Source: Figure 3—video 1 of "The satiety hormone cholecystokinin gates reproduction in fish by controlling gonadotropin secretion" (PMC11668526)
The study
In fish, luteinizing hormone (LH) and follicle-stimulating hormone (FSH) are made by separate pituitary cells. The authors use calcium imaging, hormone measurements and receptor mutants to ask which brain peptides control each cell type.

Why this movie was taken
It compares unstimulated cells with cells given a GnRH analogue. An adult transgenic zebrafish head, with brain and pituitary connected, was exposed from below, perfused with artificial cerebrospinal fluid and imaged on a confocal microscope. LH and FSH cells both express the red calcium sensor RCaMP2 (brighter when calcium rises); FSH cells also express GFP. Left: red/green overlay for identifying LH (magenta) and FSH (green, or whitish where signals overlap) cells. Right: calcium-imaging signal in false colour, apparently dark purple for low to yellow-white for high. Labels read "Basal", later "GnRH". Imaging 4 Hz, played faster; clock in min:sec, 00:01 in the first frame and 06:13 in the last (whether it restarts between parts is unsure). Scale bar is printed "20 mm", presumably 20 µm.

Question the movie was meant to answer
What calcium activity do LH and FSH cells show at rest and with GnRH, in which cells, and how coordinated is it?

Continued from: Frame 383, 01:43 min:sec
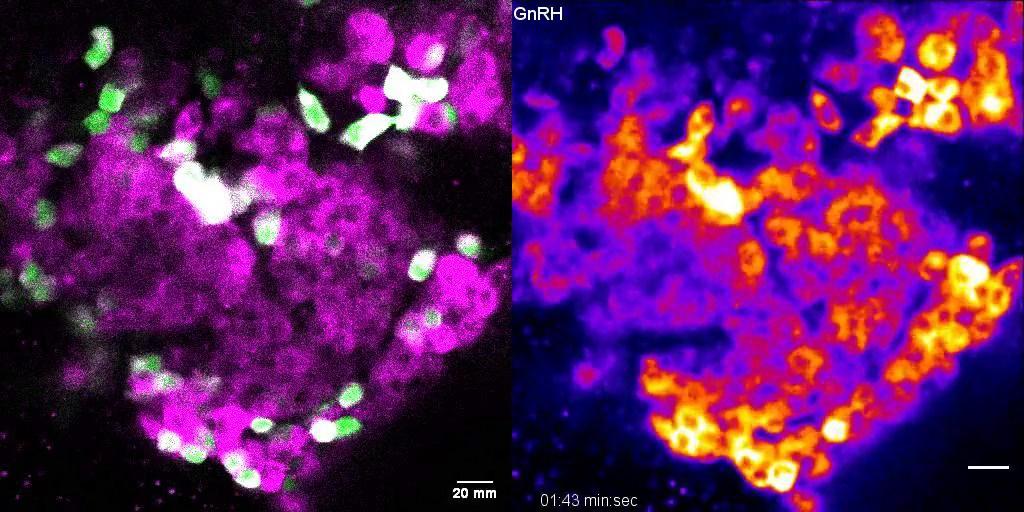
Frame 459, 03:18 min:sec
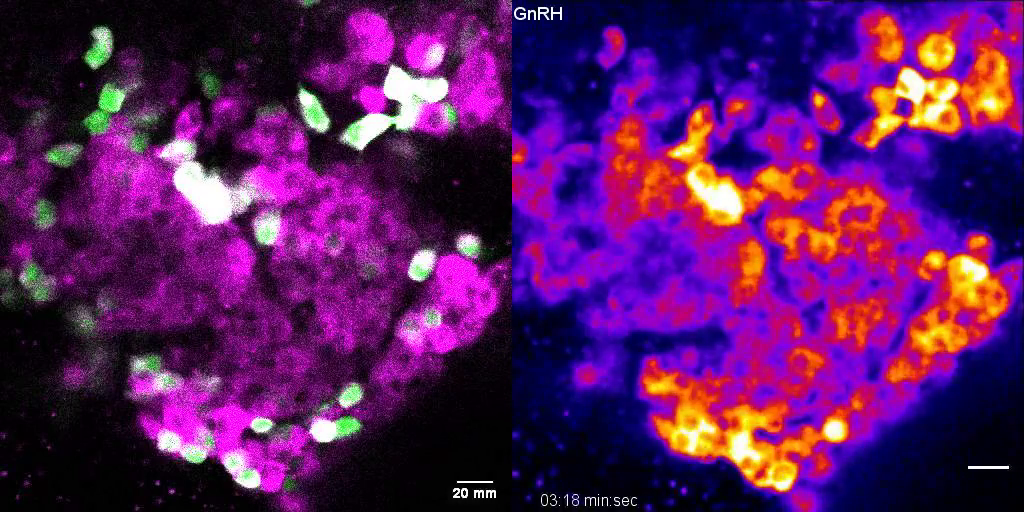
The LH cells are settling after the surge, with no second calcium wave and without their resting rhythm. LH cells along the upper far edge and at the outermost margin are still raised at 01:43, fall through 02:15 to 02:31, then nearly level off. This slow tail probably reflects residual calcium entry while pumps finish clearance, or lingering analogue. The early-recruited half instead climbs a little further to about 02:15, then sinks back by 03:18 while staying above its starting level. Such a low, smooth hump is more like slow calcium entry than a new release. A small group within that half also rises and stays raised.

The synchronous spikes that marked each assembly at rest are not visible. GnRH may have left the cells unable to fire, through store depletion, raised calcium or altered membrane potential, or the coupling may have weakened. The absence of repeated surges fits a desensitised pathway, since GnRH receptors other than the mammalian type I form carry a C-terminal tail linked to rapid desensitisation (PMC3021717). Depleted stores or washed-out analogue would look similar.

The elongated FSH cell and central FSH group remain steady, showing no visible delayed response, though the latter is near saturation.

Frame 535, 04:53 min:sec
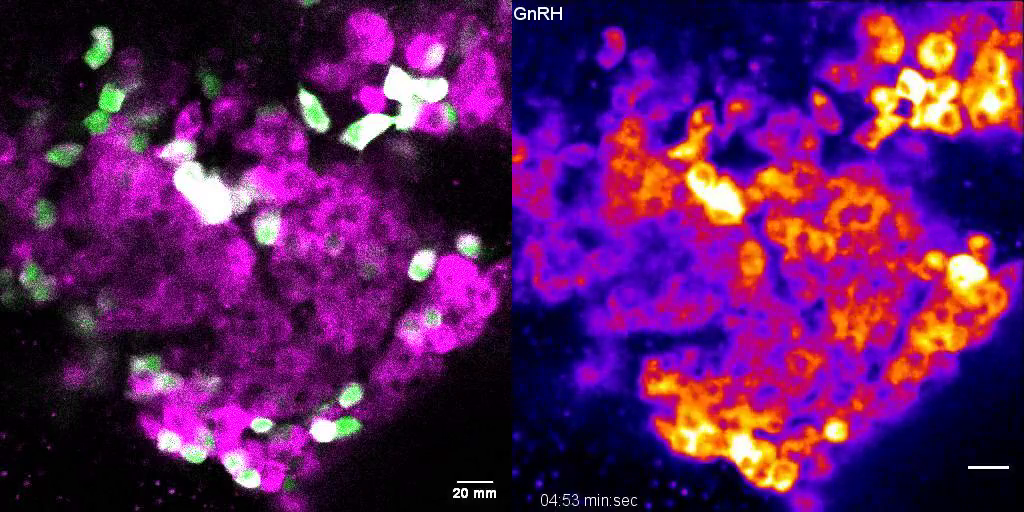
The LH cells have not fired a second burst, but some now show a slow, low-level rise in RCaMP2 signal. It is clearest in LH cells of the cluster across the gap and the adjacent marginal cluster, with a fainter rise in the facing half of the central mass. These regions creep upward after about 04:06 and are brightest at 04:53, while most of the far half stays low and the midline group that had brightened earlier dims slightly.

The rising regions are largely those recruited first. Cells there may be recovering from desensitisation or admitting calcium to refill their stores, perhaps with analogue still present. A build-up over tens of seconds suits such entry better than the abrupt store release of the first surge, but a slow focus or tissue shift on that side could look similar.

Bright FSH cells in the cluster across the gap also gain slightly, yet glare from LH neighbours and near-saturation make this weak evidence of a response. The elongated FSH cell nearby stays steady, which argues against a uniform gain in brightness.

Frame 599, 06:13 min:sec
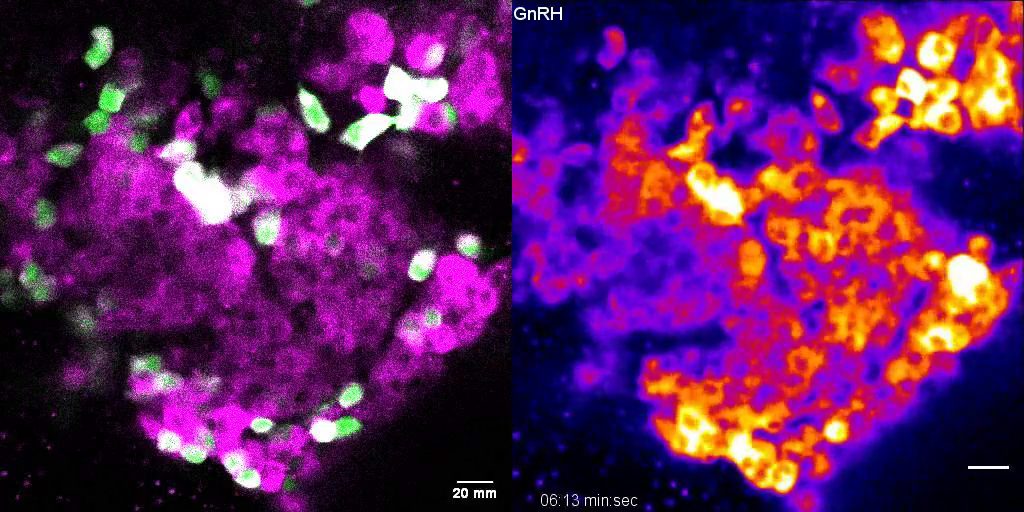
The LH cells continue their slow, low-level calcium rise without firing a second burst, and the rise now levels off. In the marginal cluster, RCaMP2 saturation extends into cells beside the brightest one by about 05:20, and a second LH patch there also rises and then holds. The facing half of the central mass gains a little, while most of the far half stays low. A plateau confined mainly to early-recruited regions suggests calcium entry balanced by pumping, perhaps with analogue still present, although local focus drift remains possible. The synchronous spikes seen within each assembly at rest have not returned.

The elongated FSH cell and the isolated FSH cells beyond the far edge stay flat. The FSH cells beside the marginal cluster, slightly raised since 03:18, now change little, and glare or focus may explain that earlier rise. Overall, unstimulated LH cells spiked together within separate assemblies, while GnRH recruited most of the visible LH population in one spreading surge and was followed by loss of that rhythm. No comparable FSH response is visible, which fits single-cell data in which only LH cells of adult female zebrafish carried a GnRH receptor transcript (PMC11565244). Saturation and glare leave some FSH cells unresolved, and calcium alone does not show hormone release.

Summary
LH cells form a large, closely packed mass with marginal clusters, and FSH cells sit singly or in small groups around it. In other vertebrates and fish, GnRH receptors act through Gq and IP3 to release stored calcium, with membrane entry adding to it and driving hormone exocytosis. Through the basal recording (00:01 to 06:13), LH cells fired brief spontaneous calcium spikes in separate assemblies: the near half of the mass, the far half, and three marginal clusters. Cells within an assembly spiked within about a second of each other; different assemblies did not spike in step.

The clock restarted for GnRH. At about 00:27 to 00:29, LH cells in two separated clusters on one side surged about a second apart. Recruitment then crossed the near half at roughly 10 µm/s and the far half at about 4 to 5 µm/s if the bar is 20 µm, reaching the outermost cells by about 01:08. Early responders were already recovering by 00:53, and most of the mass had left its peak by 01:43, presumably through waning release, desensitisation and pumping. The synchronous resting spikes were not visible afterwards. The near half showed a low hump around 02:15, and after about 04:00 some early-recruited regions rose slowly to a plateau that lasted to 06:13. FSH cells that could be resolved showed no surge.

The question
The movie answers this clearly for LH cells and partly for FSH cells. At rest, LH activity is synchronous within assemblies, with bursts and pauses, but no event is shared by the whole gland. With GnRH, most visible LH cells join one much larger surge, coordinated as a spreading sequence rather than simultaneous firing (00:31 to 01:08; compare 00:46 with 01:08).

FSH cells show no clear spikes of their own at rest. Isolated FSH cells beyond the far edge stay flat through the surge, and the elongated cell shows no comparable rise. This agrees with single-cell data from adult female zebrafish, where only LH cells carried a GnRH receptor transcript (PMC11565244). FSH cells in another recording of this study, made with cholecystokinin, do brighten, so the sensor can report their calcium. Still, the central FSH group is near saturation and glare hides others, so small or brief responses could be missed. One gland, with no vehicle control and no visible time of analogue arrival, cannot establish how general this is.

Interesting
1. The same LH cells spike within about a second of each other at rest but take about 7 s (near half) or 20 s (far half) to be recruited by GnRH. Separated clusters and a lone cell also fire. Coupling probably organises resting activity, while analogue arrival sets the order of the surge. I am fairly confident that simple relay is insufficient. In tilapia, gap-junction blockers nearly abolished LH release to GnRH (PMC4815020), so coupling may still amplify the response. A fluorescent tracer, reversed flow and gap-junction block would separate the two.

2. Synchronous LH spiking disappears after the surge and does not return within five minutes. Persistent receptor signalling may silence spontaneous firing or uncouple the cells. Confidence is high for the loss and low for its cause. Membrane recordings or dye transfer before and after GnRH, with a vehicle control, would test it.

3. Early and late LH recruits often stay saturated for a similar time, about 15 to 25 s, although some marginal cells last longer. Each cell may limit its own burst through store depletion or receptor desensitisation. Confidence is moderate, because clipping blurs the durations and a passing pulse of analogue would look similar. Sustained versus pulsed analogue, with a lower-affinity sensor, would test it. The slow late rise could be store-refilling calcium entry, but local focus drift could mimic it.

